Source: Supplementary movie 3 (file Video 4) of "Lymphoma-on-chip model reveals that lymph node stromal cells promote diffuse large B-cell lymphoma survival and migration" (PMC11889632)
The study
The authors build a chip in which a tubular vessel lined with human lymphatic endothelial cells (LECs) is surrounded by collagen I hydrogel holding diffuse large B-cell lymphoma (DLBCL) cells, with or without fibroblastic reticular cells (FRCs) from human lymph nodes. They use it to examine what these stromal cells do to the tumour cells.

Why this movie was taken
It is the with-FRC condition, paired with a movie of gel without FRCs. OCI-Ly18 DLBCL cells were labelled with CellTracker Deep Red (red) before seeding; FRCs and LECs carry no fluorescent label and can appear only in the grey image. Single panel, confocal time-lapse. In the matching figure the lymphatic vessel lies at the top. A clock (h:min:s, bottom right) starts at zero and runs for several hours; a scale bar, apparently 10 µm, is bottom left. Culture day and frame interval are not stated.

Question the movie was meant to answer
How, if at all, do labelled DLBCL cells move over time in hydrogel containing FRCs?

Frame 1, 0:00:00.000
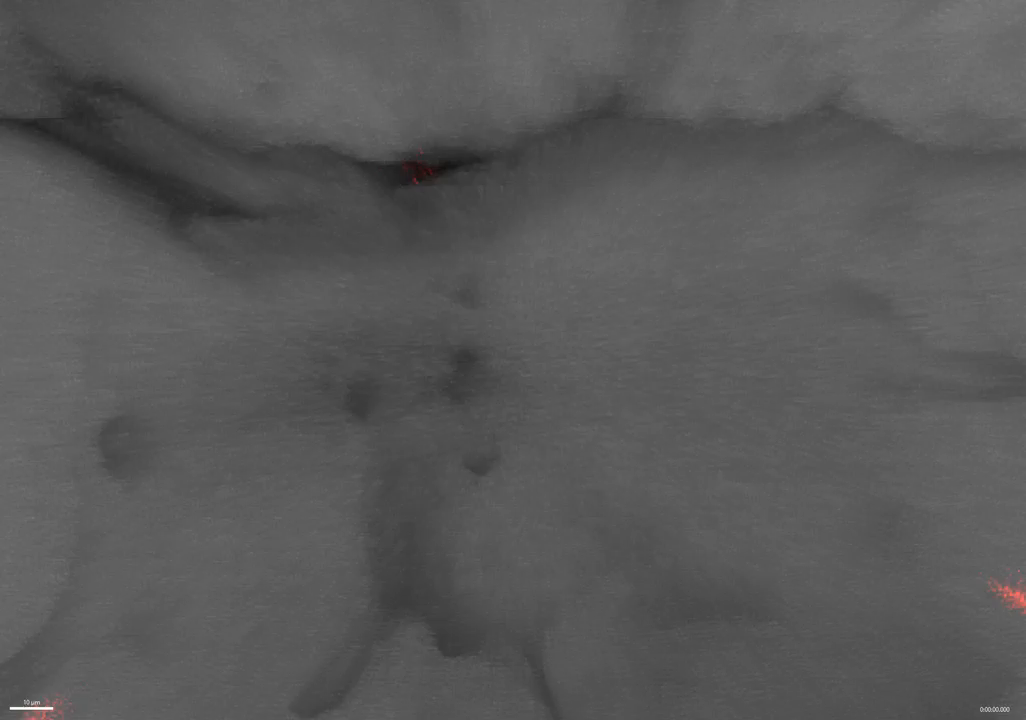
This chip rebuilds a piece of lymph node stroma: a lymphatic vessel lined with LECs, a collagen I gel, FRCs within it, and DLBCL cells that may stay put or crawl. In lymph nodes, FRCs form a contractile network that lymphocytes use as a track, and they secrete chemokines such as CCL19, CCL21 and CXCL12; LECs also make CCL21. Lymphoma B cells often keep the receptors and the fast, weakly adhesive amoeboid crawling of normal B cells, so stroma could guide, speed up or hold them. The movie tests which by following cells preloaded with a cytoplasmic dye, which marks identity, not activation.

At the start, labelled tumour cells are sparse. One weak signal lies in the dark boundary on the vessel side, probably the vessel wall or adjoining gel edge, and two others are cut off by the field edges deeper in the gel. The unlabelled, thick trunk that splits into long arms is probably an FRC spread and anchored in collagen, its branching unlike a round lymphoma cell; the smaller rounded bodies cannot be identified. Most of the gel between is free of labelled cells, so any arrival should be easy to see. One frame cannot show whether any cell is moving.

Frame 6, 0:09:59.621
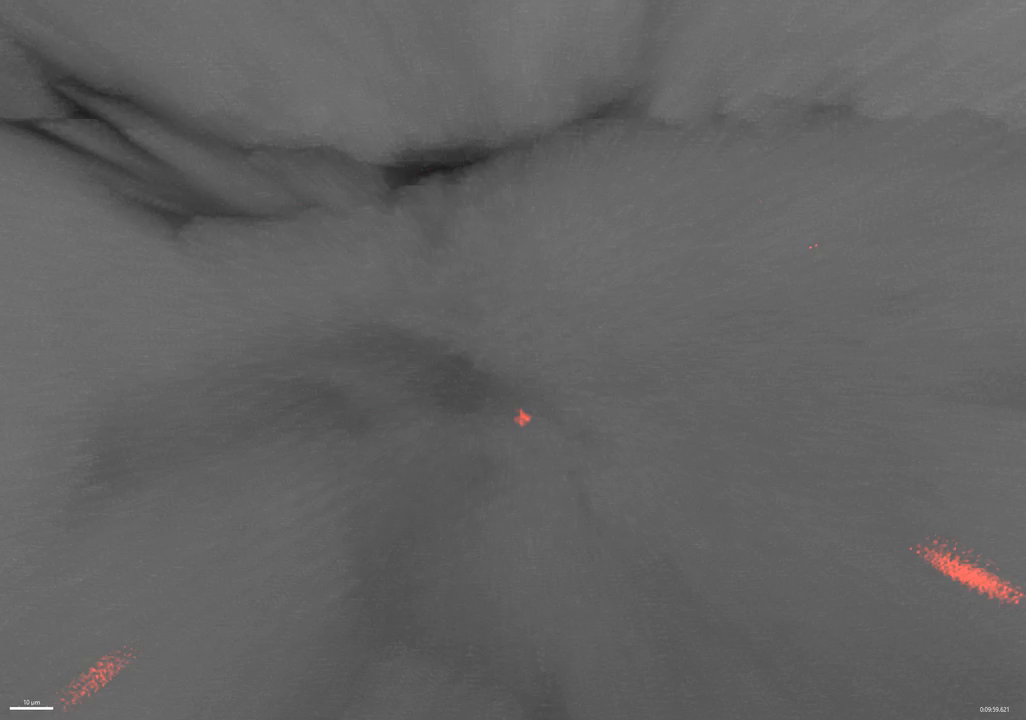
The DLBCL cells have not clearly migrated in these ten minutes. Both edge cells now lie more fully in view, but they shifted inward together, mostly in the first five minutes, as the unlabelled rounded bodies vanished and the branched, probable FRC blurred. Crawling lymphoma cells would be expected to choose independent directions, so a change in imaged depth or rendering is likelier, and the FRC probably has not retracted. The cells' long, radially pointing shapes are probably depth stretched by perspective, so they should not be read as polarised migration.

A small labelled spot has appeared beside the blurred FRC region and grown slightly, while the signal at the vessel side has faded away. These could be a cell or fragment entering the imaged depth and another leaving it; nothing links them as one cell travelling from vessel to gel. The vessel-side boundary keeps its place. Contact with the FRC, or chemokine guidance, remains untested until cells move relative to that boundary.

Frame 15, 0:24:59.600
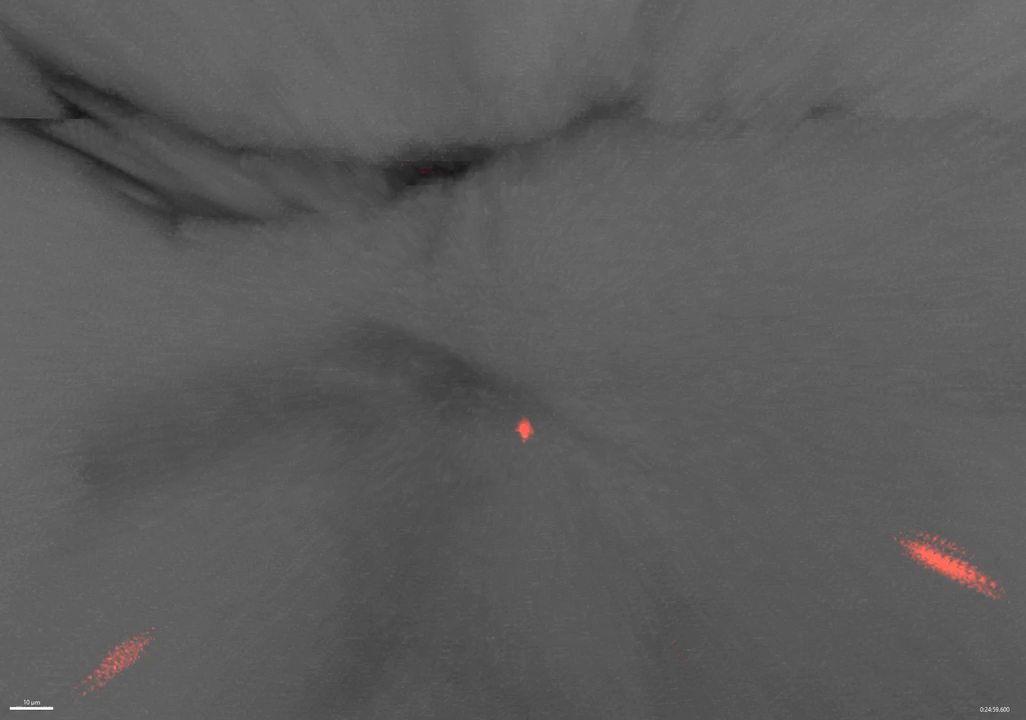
The tumour cells are still not crawling the way motile lymphocytes do. The two cells near the field edges crept inward by roughly 4–6 µm in 15 minutes, taking the scale bar at face value, while B cells in lymph nodes usually cover several micrometres each minute. Their creep is again shared and aimed at the same centre, so residual settling in imaged depth, or gel relaxation, explains it better than two cells following a cue.

The labelled spot beside the probable FRC has enlarged and moved about 3 µm away from the vessel, mostly in the first five minutes. That runs against the inward creep of the others, so it could be the first independent movement, perhaps a cell rising into view or pushing through collagen, but it is about as small as the drift. The FRC arms hold their positions, giving no sign that they pull on it.

Faint label has returned within the vessel-side boundary, so the earlier fading probably reflected weak detection rather than a departing cell.

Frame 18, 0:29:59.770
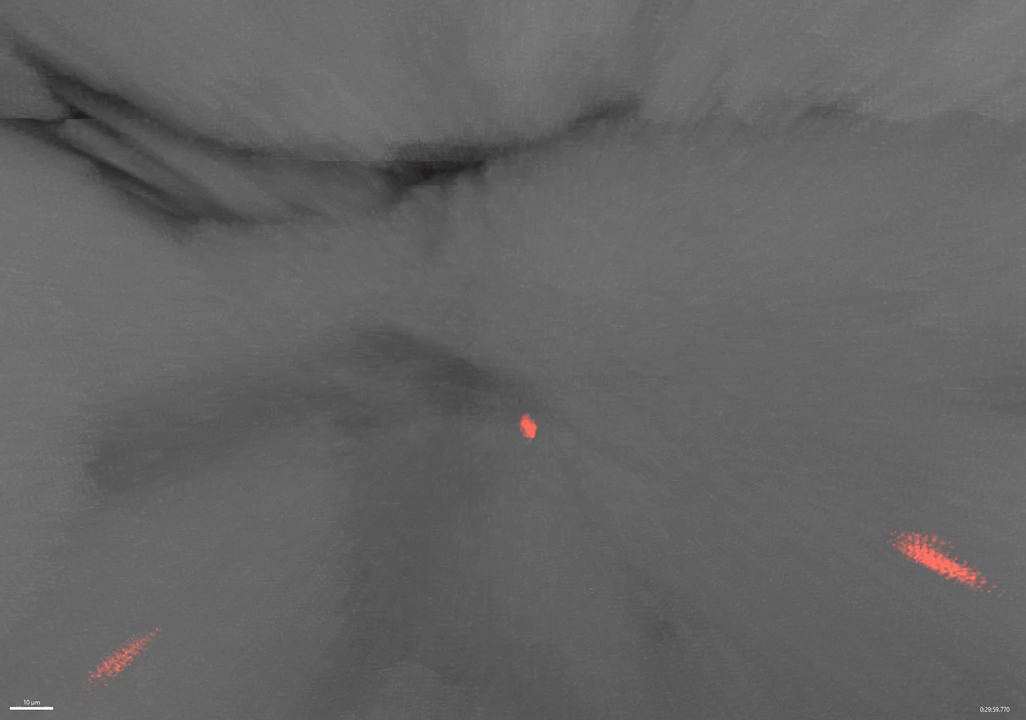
The DLBCL cells still do not crawl. Over these five minutes one outer cell's centre shifted inward by about 2.5 µm, while its inner end barely advanced; the other's centre hardly moved. A cell squeezing through collagen would be expected to pause, turn or change its leading end, but both keep their long axes, so passive displacement remains likelier. The pace has become uneven and on the whole lower than the roughly 3 µm per five minutes that both showed just after 0:10, which fits settling that dies away, although focal drift is not excluded. FRCs can contract collagen in other settings, but the vessel boundary holds its place and the probable FRC arms show no clear pull.

The small labelled cell or fragment beside the FRC changed outline slightly and shifted less than 1 µm, partly back toward the vessel. It has not continued the earlier displacement, so that is now weaker evidence of active movement. Its persistence there is compatible with FRC adhesion or simple trapping in the gel, although contact cannot be resolved.

The faint vessel-side label is lost again, consistent with a signal near the detection limit.

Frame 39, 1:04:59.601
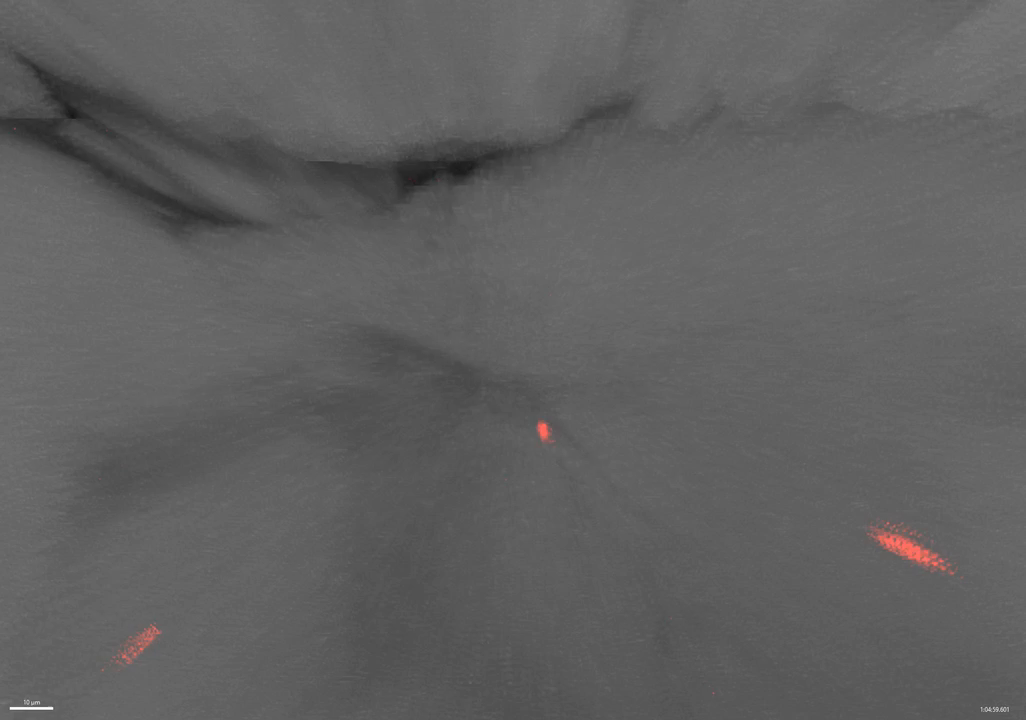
The DLBCL cells are still confined to roughly one cell length of travel over 35 minutes, with no amoeboid crawling. The outer cell on the far side of the gel from the FRC arms shifted its centre inward by about 7 µm, but its inner end advanced only about 5 µm while its outer end shortened. The opposite outer cell kept its inner end almost in place; its centre shifted about 6 µm, in early and late steps, because its outer end disappeared. Loss of one end fits label leaving the imaged depth better than crawling. A focal drift could carry cells at different depths unequally, so the mismatch does not prove active motility, but shared displacement alone is now a less complete explanation.

The small labelled cell or fragment beside the probable FRC resumed moving, sliding about 4 µm sideways away from the FRC trunk, mostly in the first ten minutes, while the vessel boundary stayed in place. This does not fit the inward convergence, so it is better evidence for local movement than before. It may be slow creeping, perhaps along a faint FRC process, or displacement by the gel. Weak adhesion to FRCs or tight collagen pores could hold cells this slow, but neither is shown here.

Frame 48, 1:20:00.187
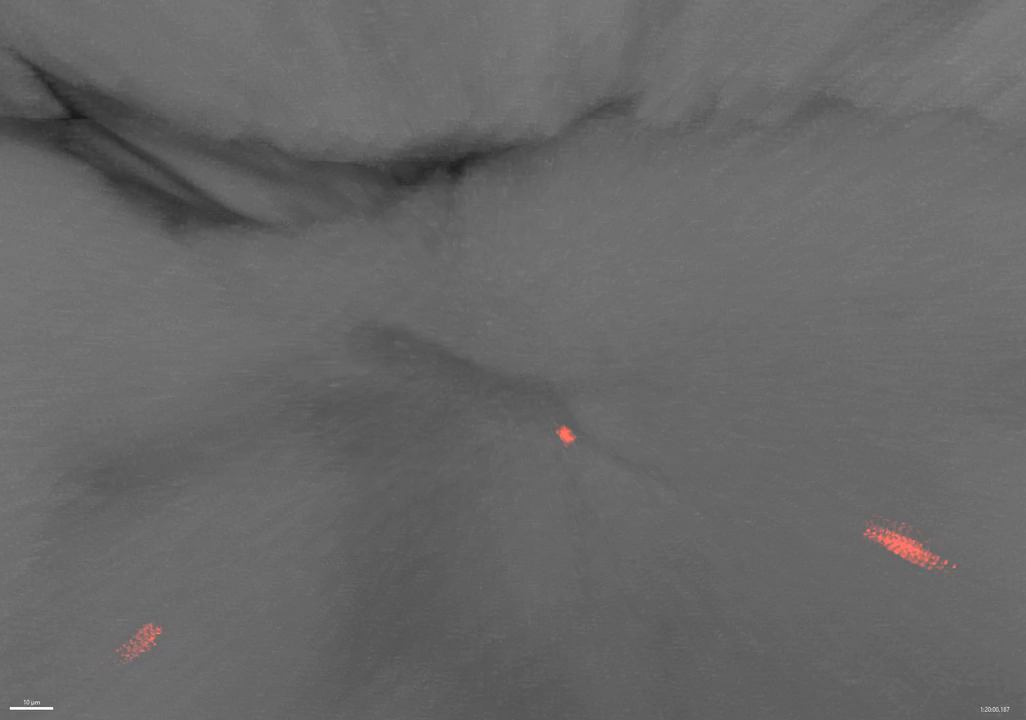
The small labelled DLBCL cell or fragment is now the only one with clear movement of its own. After staying nearly still for about five minutes, it slid some 5 µm farther from the FRC trunk, about its own visible length, and became rounder. The two outer cells crept inward by only about 1 µm, so shared drift cannot easily explain this slide. The start after a pause, in the same direction as before, fits slow creeping, but at roughly 0.5 µm per minute it is still far from fast amoeboid crawling.

The probable FRC's nearby arm appears to lengthen toward the same side, and its fine extension now runs at a shallower angle past the labelled cell; the arms no longer look fixed, as earlier notes held. Cell and arm tip shift together, so the lymphoma cell may be carried by an adherent FRC process or be following it. Contact in depth is unresolved, and faint contrast makes the arm's change uncertain. The vessel boundary keeps its place.

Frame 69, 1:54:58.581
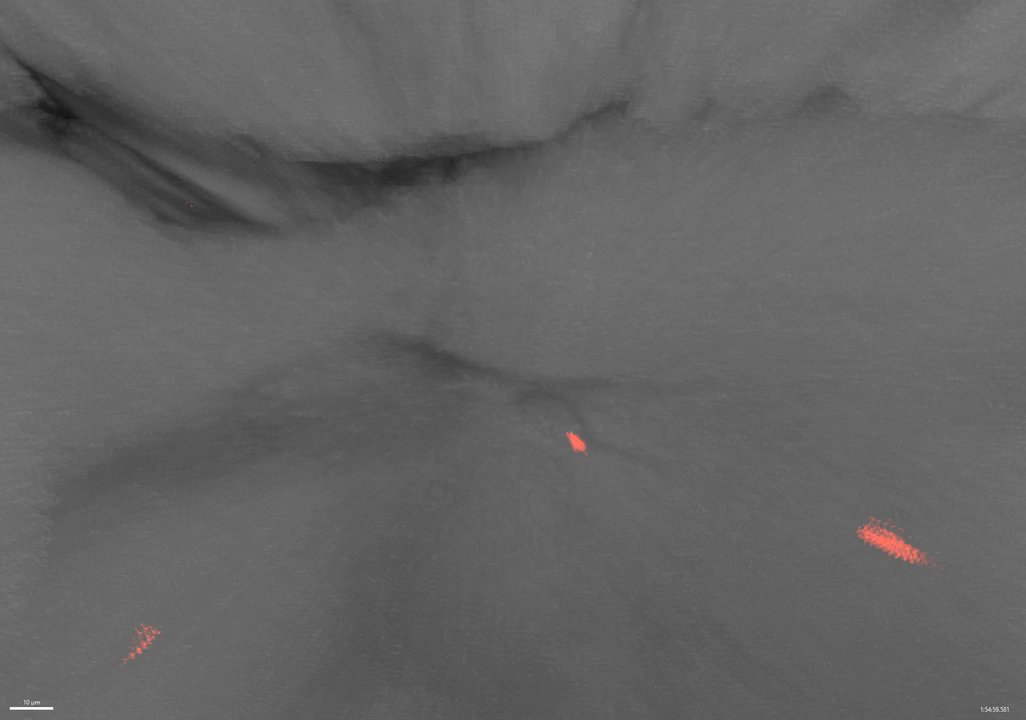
The small labelled DLBCL cell or fragment seems to move with the FRC process beside it rather than migrating away. It slid about 6 µm farther from the trunk over roughly 15 minutes, paused until about 1:40, then returned about half that distance. This reversal weakens the earlier picture of persistent creeping in one direction.

The nearby FRC arm now ends in two processes: a faint, straight one roughly parallel to the vessel, and a curved one that hooks down to the labelled cell and continues past it. The bowing appeared as the cell reached its farthest point and grew as it came back, so the pair may be attached, with the process going slack. The cell could equally be crawling back and forth along it.

A thin strand also linked the FRC arm and the vessel-side boundary at about 1:50, then faded within five minutes; it may be a fine process passing through the imaged depth. The outer cells gained only small inward shifts, mainly by losing visible length at one end. Dark strands within the boundary merged and separated while its outline held, so LECs or adjoining stromal cells may be reshaping there, though a change in imaged depth could look similar.

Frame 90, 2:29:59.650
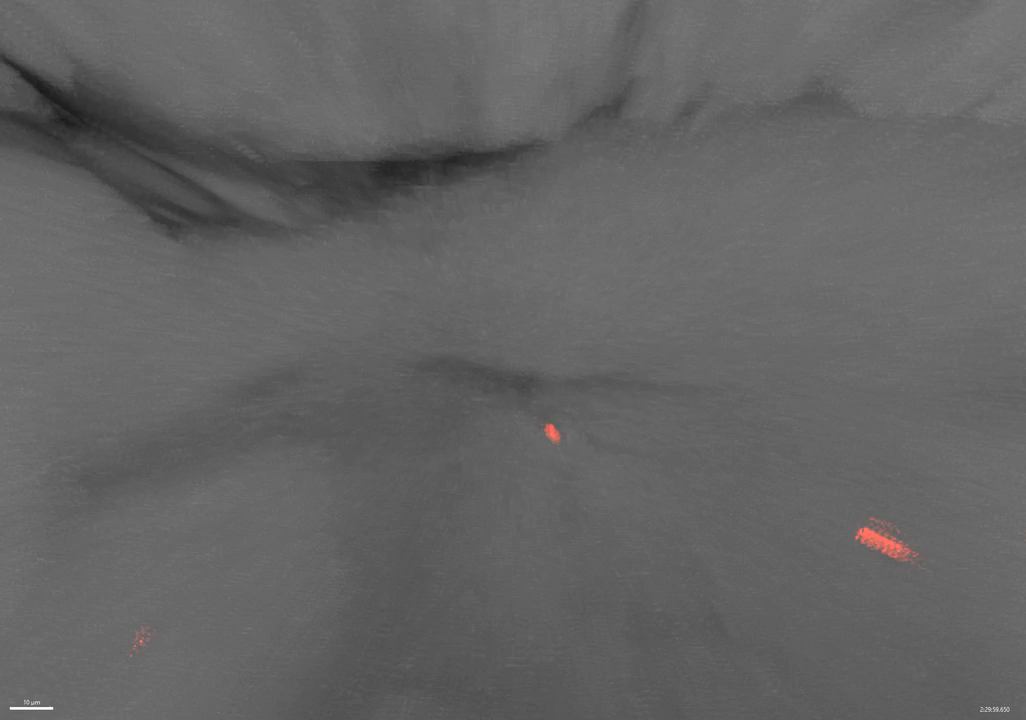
The small labelled DLBCL cell or fragment has now crept, or been drawn, back toward the FRC, undoing more of its earlier outward trip. It stayed almost still for roughly the first 20 minutes, then moved about 4–5 µm toward the fork in the FRC arm, at about 0.3–0.4 µm per minute. The curved link between fork and cell became hard to see, but the part of the same process lying beyond the cell stayed in place, so the gap between them widened as the cell withdrew, while the straight process also held its position. If the whole process were retracting with the cell attached, that far stretch should have come along; the cell sliding along it fits better, although a separate FRC tether on the fork side could still pull.

The trunk-side end of the dark FRC segment also receded toward the fork, opposite to the cell's motion, so shared drift is unlikely. FRC contraction is plausible, but fading contrast could mimic it.

The outer DLBCL cells barely moved. One dwindled to specks in place, probably leaving the imaged depth rather than dying or migrating.

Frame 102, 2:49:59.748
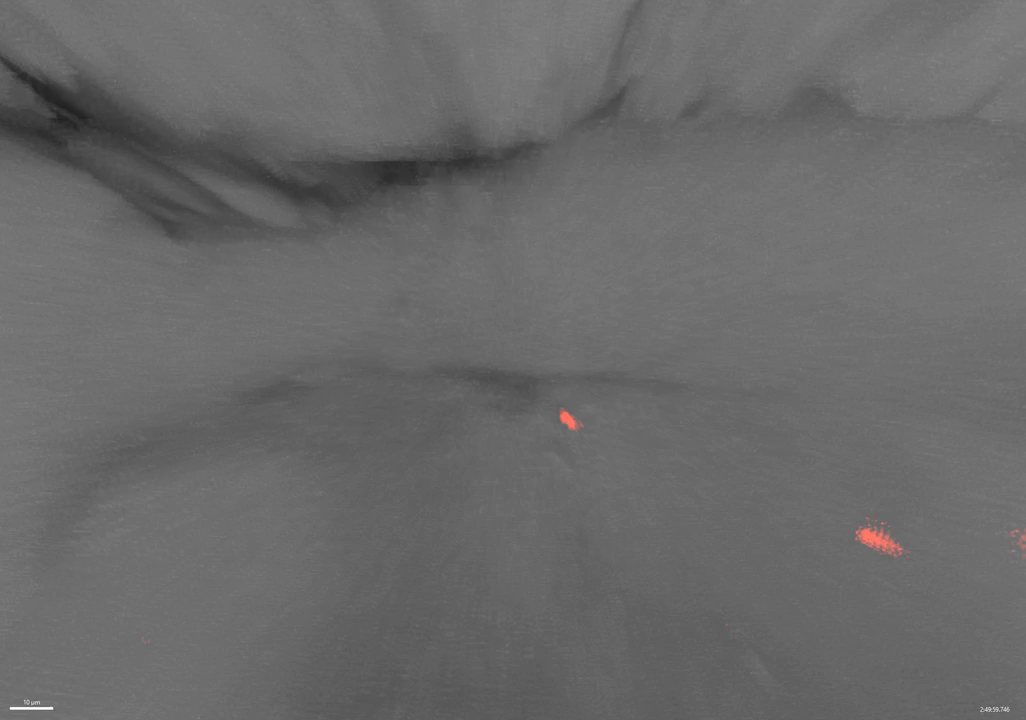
The small labelled DLBCL cell or fragment probably creeps under its own power here, because it now moves away from the FRC stub that might have been pulling it. It first went about 3 µm nearer the FRC fork, rounded up beside the stub, then reversed. Over the last 15 minutes it slid about 6 µm outward, roughly alongside the straight FRC process, fastest at the end (near 0.5 µm per minute), and elongated again. The stub stayed near the fork, so a gap opened. Retraction alone does not explain the cell's path; slow back-and-forth probing near FRC surfaces fits better, although a thin unseen tether or local gel movement remains possible.

The probable FRC's trunk-side arm has become clearer and continuous again, so the recession I described earlier was probably a change in depth or contrast.

One outer cell has faded below detection in place, the other lost length at its outer end, and new label entered at the field edge, consistent with continuing drift.

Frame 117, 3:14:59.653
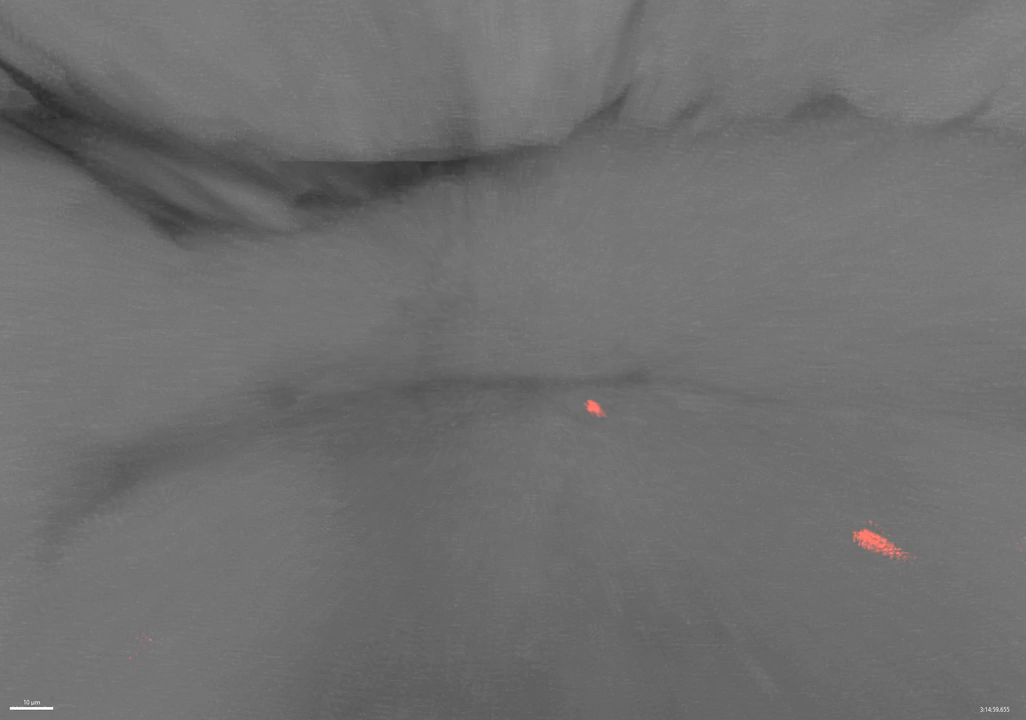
The small labelled DLBCL cell or fragment keeps creeping outward beside the straight FRC process, now without the reversals seen earlier. It covered about 7 µm in 25 minutes: about 2 µm in the first five, then a steady 1–1.5 µm in each later five, with no clear stop. Its path is angled slightly toward the process, so the gap narrowed. The neighbouring outer cell stayed within about 1 µm while its outer end tapered, so shared drift does not explain this path.

The probable FRC changes too. The dark stub at the fork faded about halfway through, leaving one continuous arm whose darker section now reaches past the lymphoma cell and ends in a small thickening. FRC cytoplasm may have flowed outward along the arm, carrying or guiding the cell, which reopens the passive transport I had thought less likely. A change in imaged depth could also shift the contrast.

A strand between the arm and the vessel boundary came back from about 3:00, where one had shown briefly at 1:50, and was diffuse again by the end. It could be a process approaching the vessel, but its coming and going and its depth-stretched form make a structure drifting in and out of focus likelier.

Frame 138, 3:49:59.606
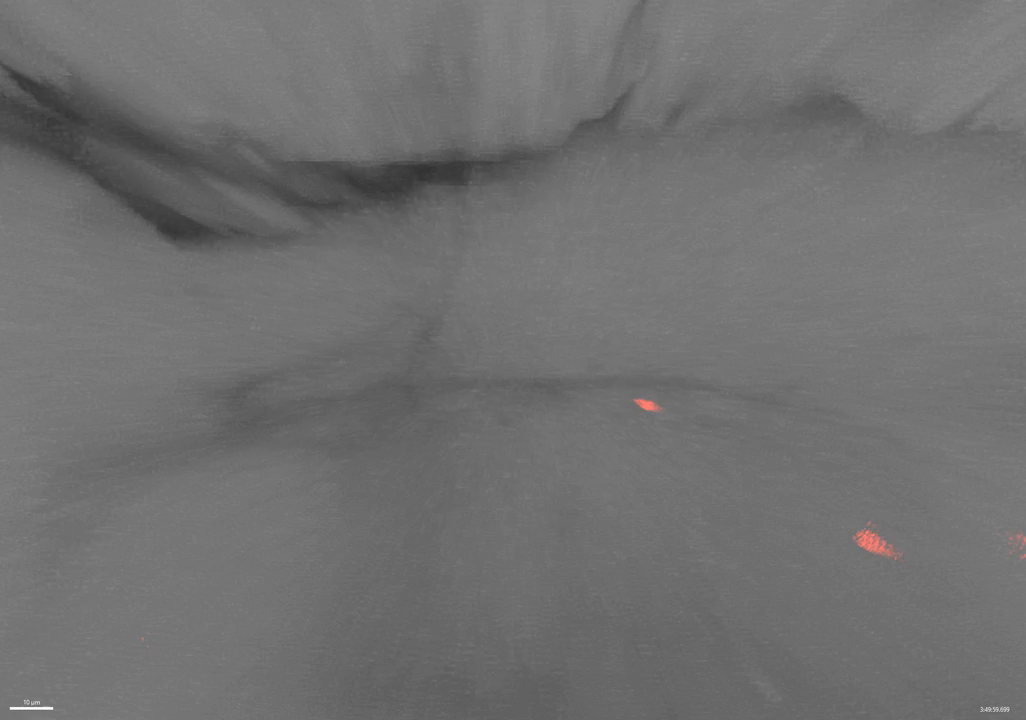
The small labelled DLBCL cell or fragment keeps creeping along the probable FRC arm, now following its curve. It covered about 12 µm in 35 minutes, averaging 0.35 µm per minute: faster at first, then a pause of roughly five minutes, then on again. It approached the arm and elongated, then turned slightly away from the vessel as the arm bends. The neighbouring labelled cell held its place, merely losing visible length. The lymphoma cell has drawn level with where the arm's thickening lay, while the arm advanced little if at all, so crawling along it, or along collagen it aligned, fits better than the cytoplasmic carriage I suggested. Contact in depth remains unproven.

The shadow between arm and vessel sharpened late into a narrow upright strand, then leaned and joined a band toward the trunk. I had favoured an out-of-focus structure; an FRC process reaching toward the vessel is now more plausible, although a depth change could also reveal it, and attachment to LECs is not shown.

